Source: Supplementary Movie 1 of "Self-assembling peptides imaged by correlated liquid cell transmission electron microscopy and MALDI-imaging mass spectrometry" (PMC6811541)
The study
The authors film synthetic peptides in water inside a sealed liquid cell (a thin liquid film between two silicon nitride windows) in a transmission electron microscope, then test by mass spectrometry imaging of the opened chips whether the peptide is still intact. No cells are present.

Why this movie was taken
It belongs to the tests of strong beam exposure. The sample is KLDL, a linear self-assembling peptide, at 0.5 mg/mL, irradiated continuously for 30 min in total at a deliberately high flux (26.6 electrons per Å² per s; 300 keV). One unstained bright-field grey-scale panel; denser or thicker material looks darker. The camera ran continuously with 0.5–1 s exposures; the frame interval, playback speed and the part of the 30 min shown are not stated, and no clock is printed. Scale bar 1 µm; its length differs between the first and last frames, so the magnification changes. Identification rests on the caption and text; the exact field positions are unsure.

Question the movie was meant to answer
What, if anything, is visible in the peptide solution under continuous high-flux irradiation, and how does it behave over time?

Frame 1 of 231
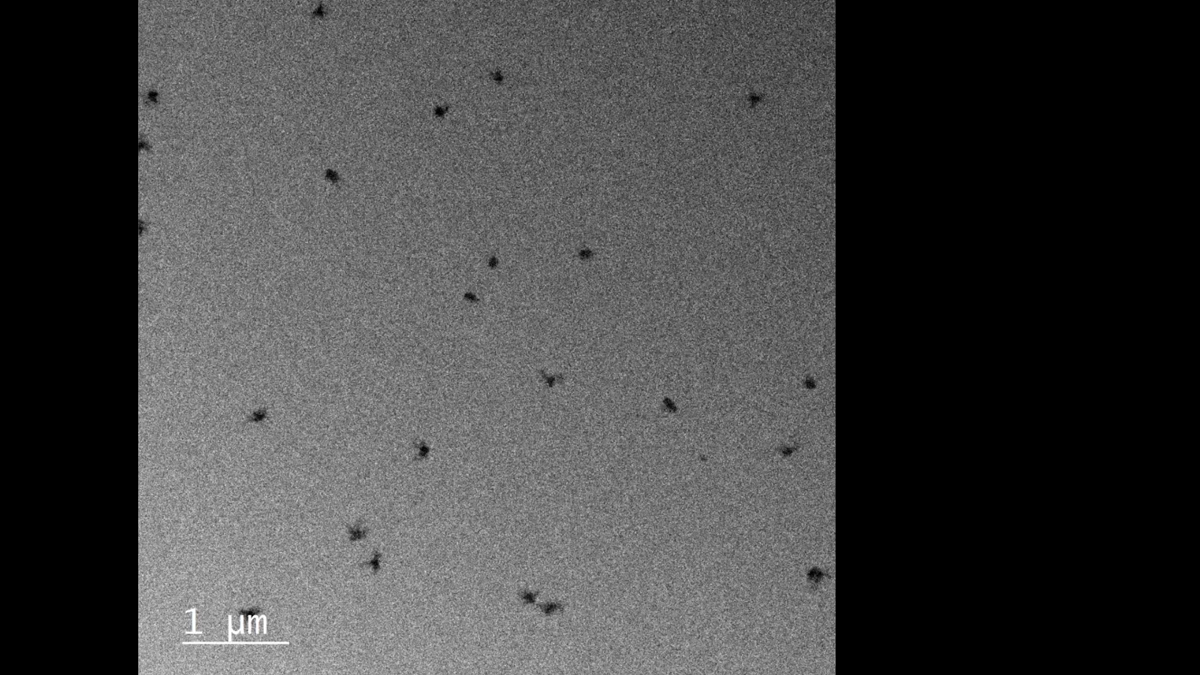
The system is a thin film of water holding KLDL, a peptide whose name suggests alternating charged (lysine, aspartate) and oily (leucine) residues. In related peptides this pattern favours β-sheets: leucine faces pack together away from water, opposite charges pair, backbones hydrogen-bond, and the sheets grow into fibres about ten nanometres wide. Such fibres, unstained and made of light atoms, barely scatter more than water, so dispersed peptide could be present yet invisible. The experiment probes whether electrons themselves reshape this material. At this flux, 30 minutes delivers roughly 48,000 electrons per Å², and radiolysis of water yields hydroxyl radicals and hydrated electrons that can cleave or crosslink peptides.

The film already contains about twenty compact, dense bodies, mostly 100–200 nm across, separated by featureless solution. Several have short, ragged projections, and two nearly touch, as expected of clumped material rather than smooth spheres; no long fibres or network are resolved. The bodies are probably peptide aggregates, but beam-made products or salt and contaminant particles remain possible, since contrast reports mass and thickness, not chemistry. The gradual background shading probably reflects varying liquid thickness or uneven illumination. One frame cannot say whether the bodies float or adhere to a window, or whether they predate irradiation.

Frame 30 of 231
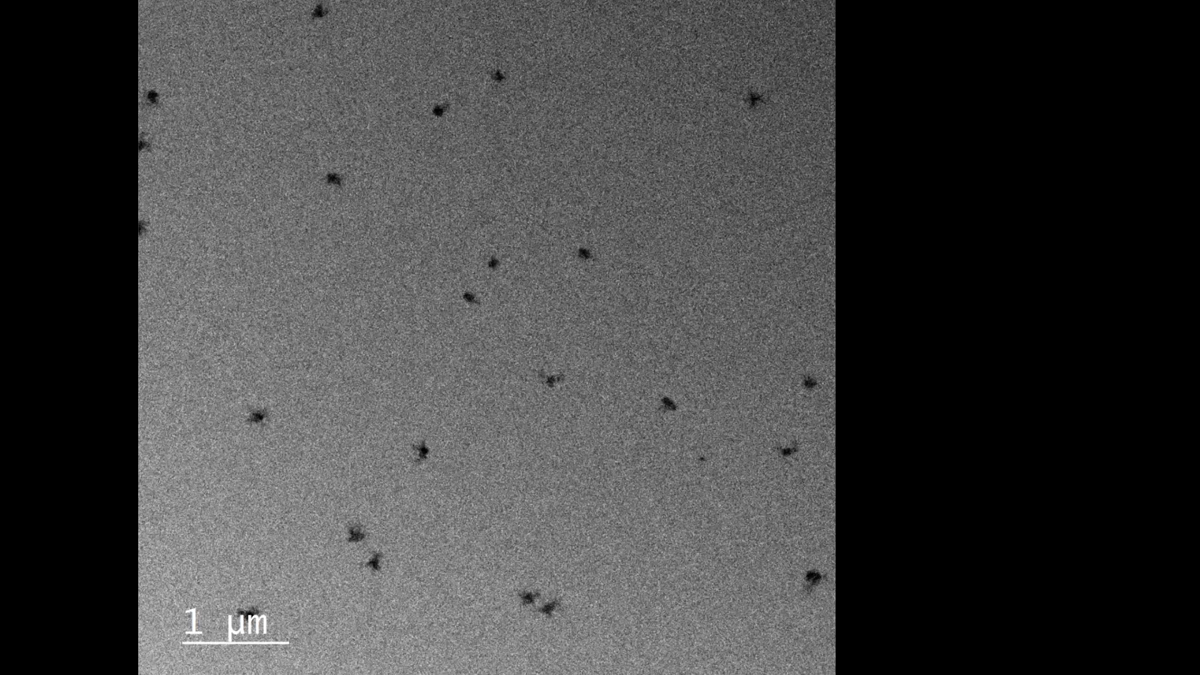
The dense bodies are held in place while jittering locally, so most are probably tethered to a window or caught in unseen material. All keep their neighbours, yet some shift by a few tens of nanometres in differing directions, which stage drift would not produce. A free 150 nm particle in bulk water would wander micrometres in a second. Brownian kicks around a flexible attachment could explain the confined wobble, perhaps helped by beam-induced charging.

The bodies' ragged outlines also change back and forth: the one furthest toward the upper right goes from a compact clump to a star with side arms. I earlier read such projections as clumped structure; they may instead be partly motion smeared within each 0.5–1 s exposure, making true shapes and sizes less certain.

No body clearly grows, dissolves or merges, even in the close pair, and none appears. Any beam chemistry has not visibly changed the population over this interval, though intact shape would not prove intact peptide.

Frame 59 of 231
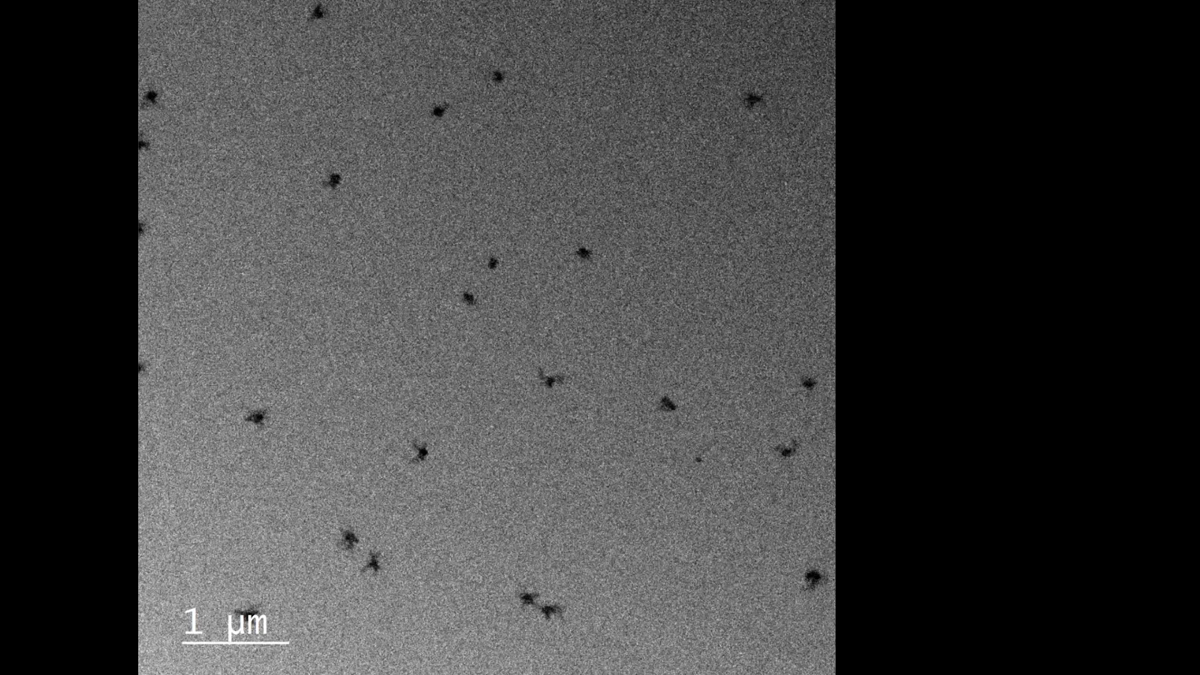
One body of the close pair toward the lower left swings on its attachment, which suggests a flexible tether. It jumps roughly 100 nm, bringing its centre from about 315 nm to about 245 nm from its neighbour, and stays close for part of the interval. It then swings away in another jump and settles on a different bearing, about 50 nm from where it began, with the gap near its starting value. While they are close, a thin dark strand briefly bridges them. This may be a fibril arm or bundle reaching across, but contact does not lead to fusion. The neighbour stays within about 15 nm, so it is probably more firmly held. The body in the upper-left interior also roams, by up to about 60 nm, and partly returns, so loose attachment is not unique to the pair.

Several bodies keep recognisable arms, including the two-armed one near the centre and the clawed one beyond the pair. This weakens my motion-smear reading: at least some projections are probably real, perhaps fibrils extending from a denser core.

A further body appears at the left edge late on. Its neighbours barely shift, so stage drift does not explain it; probably a mobile body wandered in, though local formation cannot be excluded. Elsewhere, no body clearly grows or dissolves despite continued irradiation.

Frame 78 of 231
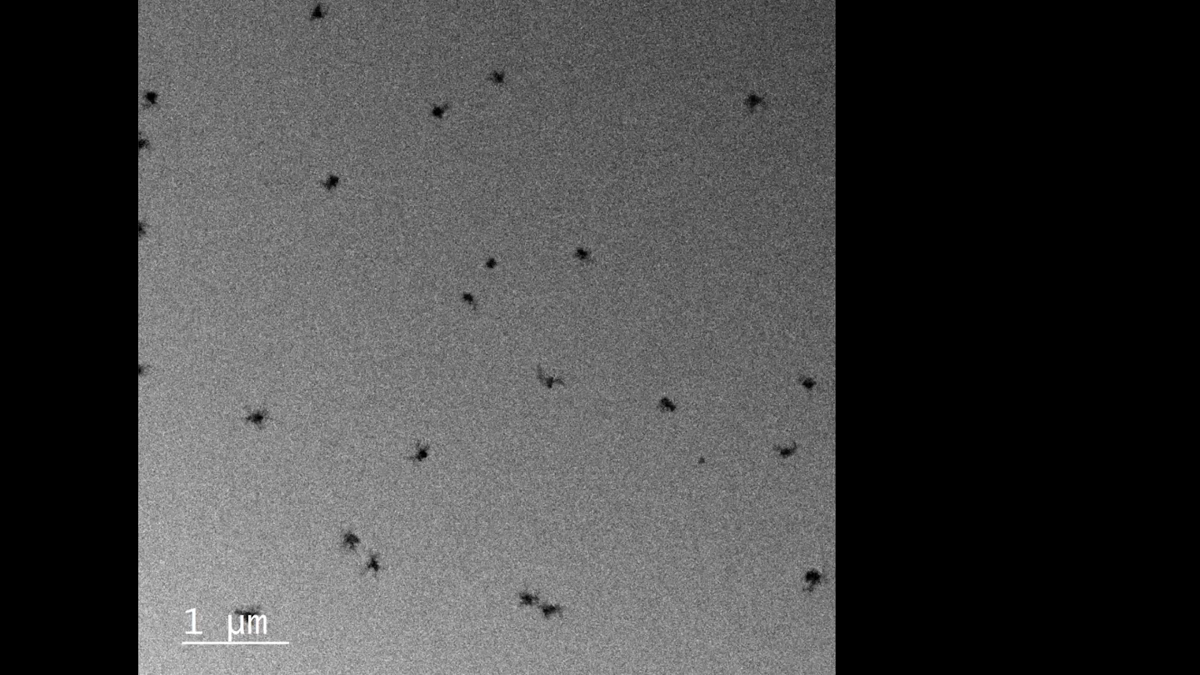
The bodies behave as anchored aggregates whose projecting parts remain flexible. Their centres stay within a few tens of nanometres while their outlines rearrange: the clawed body near the right edge ends with a more continuous curved arm, and the lower of the two small central bodies ends with a short tail. Bending or rotation of soft peptide arms would explain this without adding material, though motion within an exposure and noise also alter such faint edges.

The smallest body, a speck about 50 nm across, shifts by roughly 40 nm early on and then stays put. A free particle that small should diffuse out of view, so it too is probably attached.

Both close pairs stay distinct without fusing, and the lower-left one shows no new swing. The bodies at the left edge also hold station, so the newcomer I called mobile may instead be a tethered body that rocked into view. No clear growth, dissolution or new aggregation accompanies the continued irradiation.

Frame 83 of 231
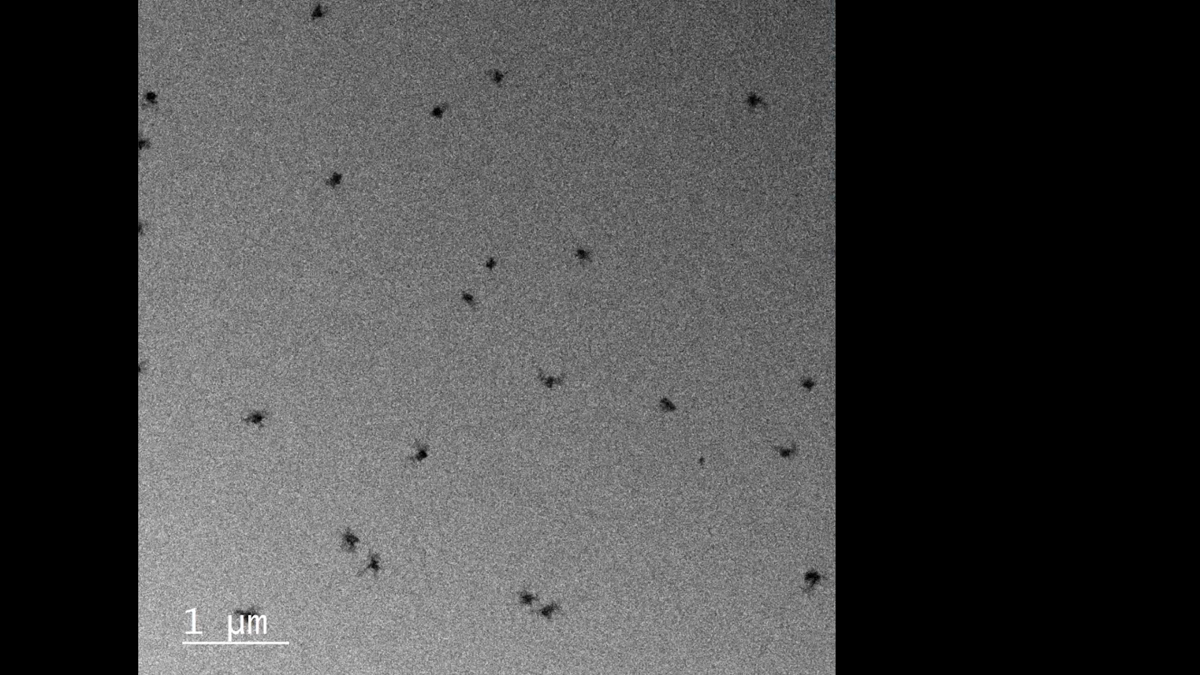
The anchored aggregates remain in place while their soft edges keep rearranging, consistent with thermal motion of flexible peptide arms around firmer cores. The lower of the two small central bodies has a shorter tail, the two-armed body's upright arm looks shorter, and the clawed body's curved arm has flattened. The lower member of the lower-left pair now shows a clearer arm pointing away from its partner. With losses and gains at different bodies, bending or tilting is a better explanation than steady fibril growth or erosion, although noise limits faint edges.

The body in the upper-left interior shifts by about 40 nm while its neighbours barely move, so it probably has a looser attachment. No body joins or leaves, and neither pair fuses. The recording goes blank just before this frame, so the elapsed time and dose are uncertain; the aggregates survived the gap, but their stability cannot be turned into a rate.

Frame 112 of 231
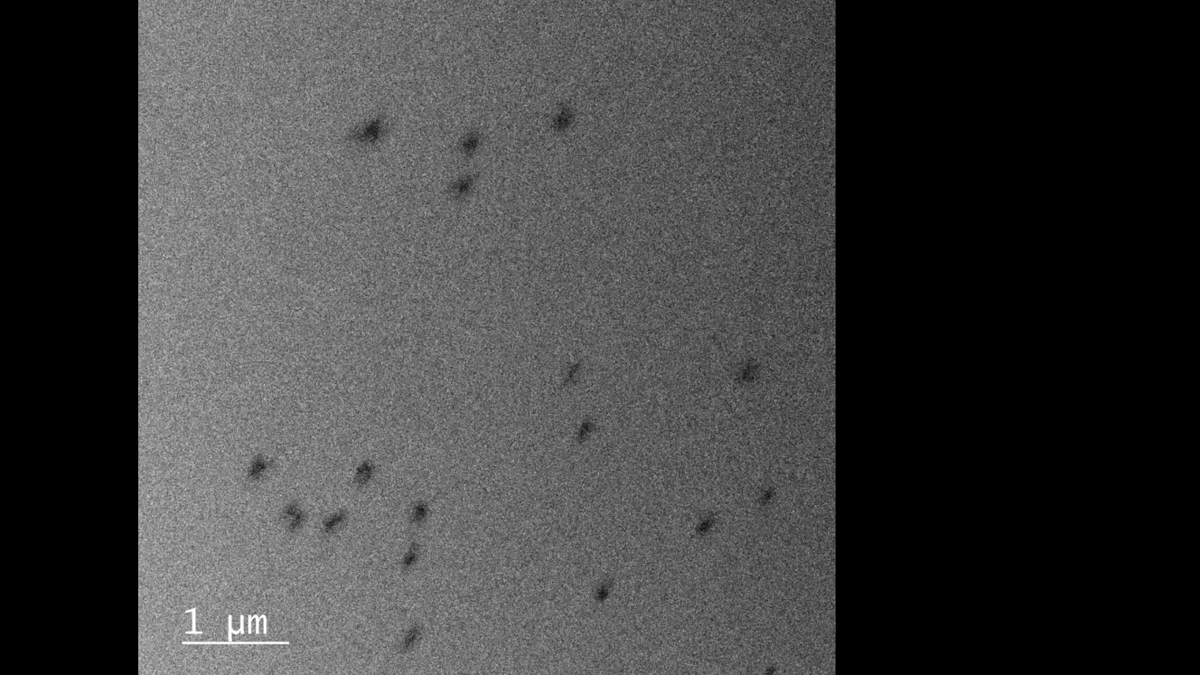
The aggregates stay fixed to their support while the stage carries them about 4 µm across the field, so part of the original group is still in view beside newly exposed bodies. The fields overlap: at least nine of the earlier bodies, including the loosely held one in the upper-left interior, reappear lower down with the same spacings to within about 40 nm. They therefore carry the dose received at the first site, and they come through the move without clear loss or gain. The bodies that enter above and to the side of them have the same character, dense cores about 100–200 nm across, several with radiating arms. Neighbouring areas therefore already held such aggregates, although stray exposure there is unknown.

Within the shifted field, the cores keep their spacing. Their arms blur away and then return in much the same form, so the softening is focus-related, not erosion. In the current frame all the bodies are smeared along one diagonal and have moved together by a further half a micrometre, indicating focus or stage adjustment. Such rigid shifts support attachment to a common surface, probably a window. One persistently fainter body probably holds less material or lies at another depth. No growth or fusion is evident.

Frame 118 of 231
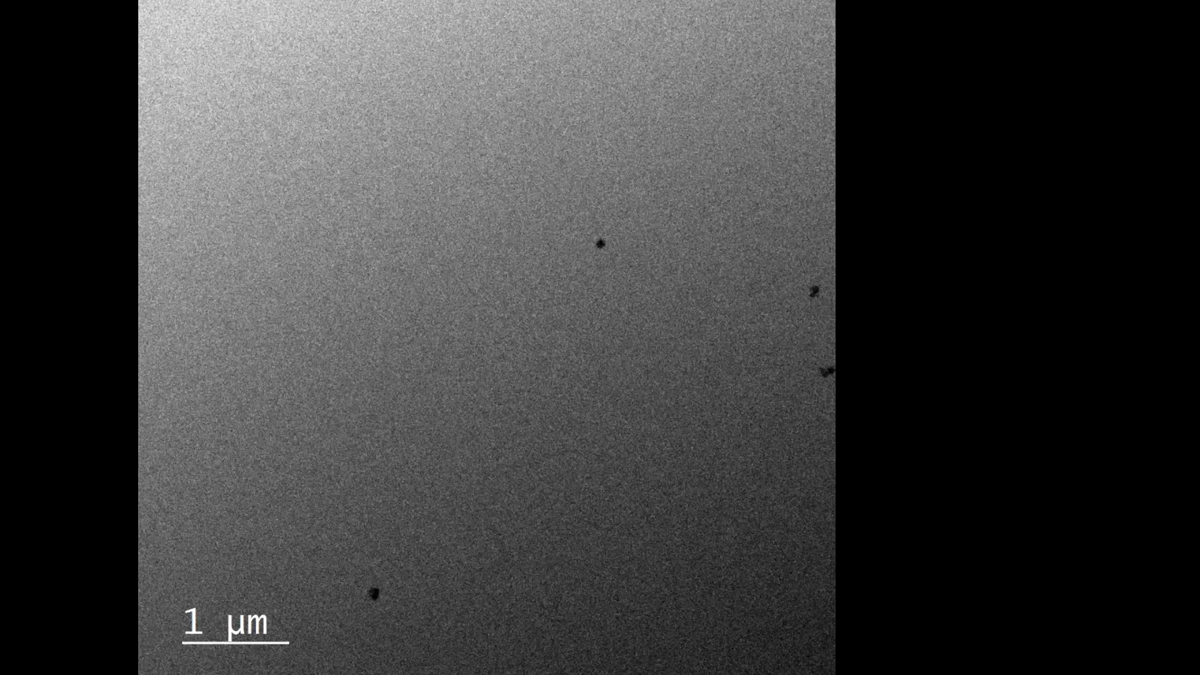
The aggregates are distributed unevenly over a common support, and the movie is now surveying that distribution rather than recording dissolution. Successive fields overlap and carry the same bodies across by one to three micrometres at a time, with spacings preserved over more than ten micrometres in total. Such rigid travel is stage motion, and it strengthens the case for attachment to a window, since freely diffusing bodies would scramble their pattern.

The population thins along this path, from about seventeen bodies to four, which are compact and mostly around 100 nm across; the better focus exaggerates the change in size. Uneven adsorption or settling could cause the thinning. A beam contribution at the original site is possible, but the prior doses are unknown. Bodies are already present when each neighbouring area enters view, so prolonged recording there is probably not required to make them. A close doublet stays two-lobed through several views, and a faint body keeps its place beside an arched one, with no visible growth or fusion.

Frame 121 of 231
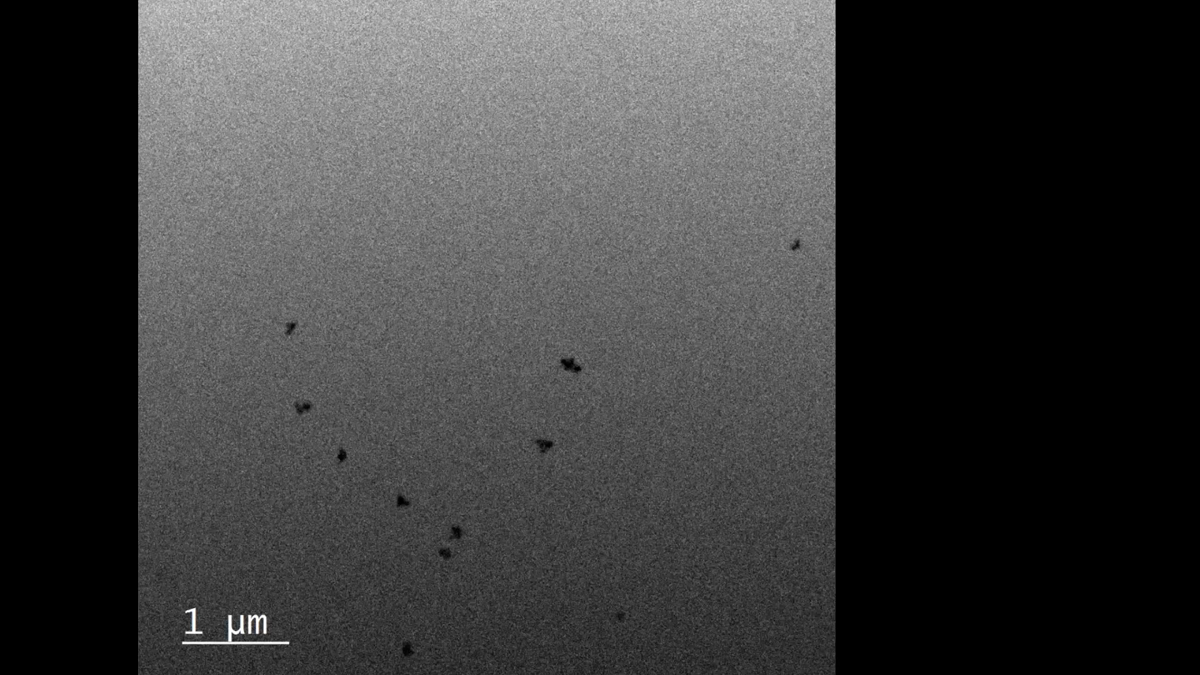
The aggregates are patchily deposited across the window, and this survey now returns to a denser patch. Two bodies at the margin of the sparse field reappear with the same spacing, about 0.75 µm, after a net shift of roughly 5 µm, accompanied by nine neighbours. At least seven of these bodies already hold that arrangement while the stage is moving, so the higher count reflects a new area, not new assembly.

On the way, a thick, nearly opaque border appears, probably the silicon frame at the window's edge. The bodies and the border shift together, reinforcing attachment. The background is brightest beside the border, consistent with thinner liquid there if the windows bulge outward under vacuum, although uneven illumination could contribute.

The bodies look pale and doubled near the border, then become dark and compact again. Focus, display contrast and stage motion explain this better than dissolution and recovery. No growth or fusion is evident.

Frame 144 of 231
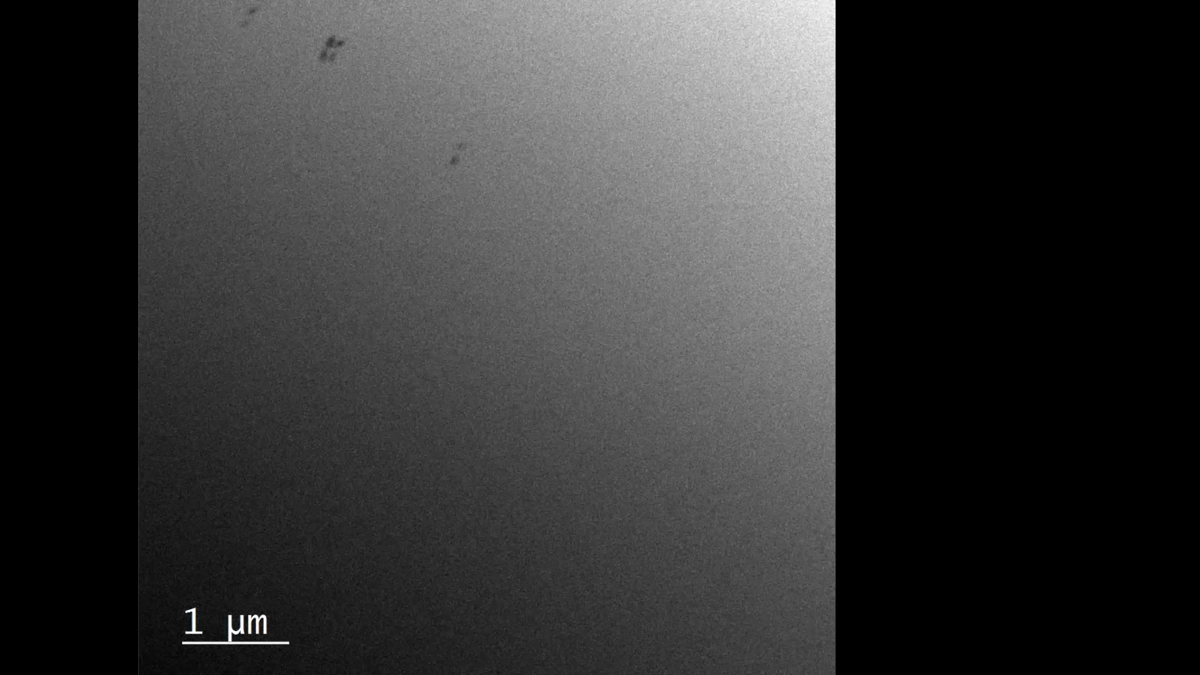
The largest aggregate pivots in place while the stage pauses, the clearest individual motion in this stretch. Its roughly 200-nm-long outline steepens from a tilt of about 28° to about 60°, with one brief swing part of the way back. Its centre meanwhile stays within a few tens of nanometres of its place among its neighbours. A rigid clump on a flexible point attachment, turned by thermal kicks and perhaps beam charging, would do this, and the back-swing favours rocking over a single re-seating; bending or out-of-plane tilt could contribute.

The survey then resumes. Neighbouring bodies cross the field with their spacings kept, in steps of up to about 2.3 µm, and new aggregates arrive already formed. The deposit thins from more than a dozen bodies to three, again fitting patchy adsorption or settling, although prior dose remains unknown.

The last three bodies look pale and doubled by a similar offset along one diagonal, so stage motion or defocus is likelier than splitting. I cannot confidently match them to earlier bodies. No growth or fusion is evident.

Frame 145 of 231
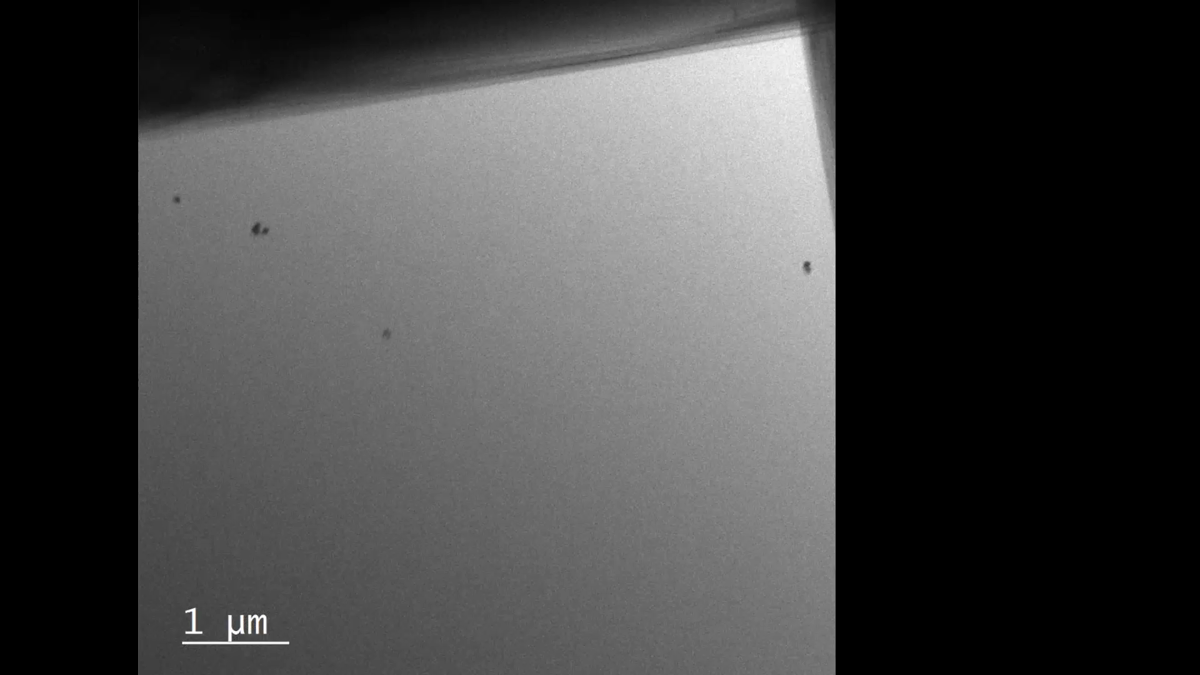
The aggregates here are attached near a corner of the window and have come through the interval intact. The same three bodies travel together by about 1.8 µm, with their spacings matching to within a few tens of nanometres, so the stage moved and they did not. The doubling seen before is gone: the pale four-spot cluster is now a larger and a smaller lobe lying close together, and its neighbours are single. This confirms that the doubling was an exposure or focus effect rather than splitting, while the two-lobed form is real, probably two aggregates touching or nearly so. One body stays fainter than its sharp neighbours, so it probably holds less material.

Two opaque borders meet at roughly a right angle, strengthening the silicon-frame reading. The bright corner fits thin liquid where the window bulges least; a thinner column holds less peptide, which might explain the sparse deposit. The fourth body, near the side border, came from outside the previous field, so it is not new assembly.

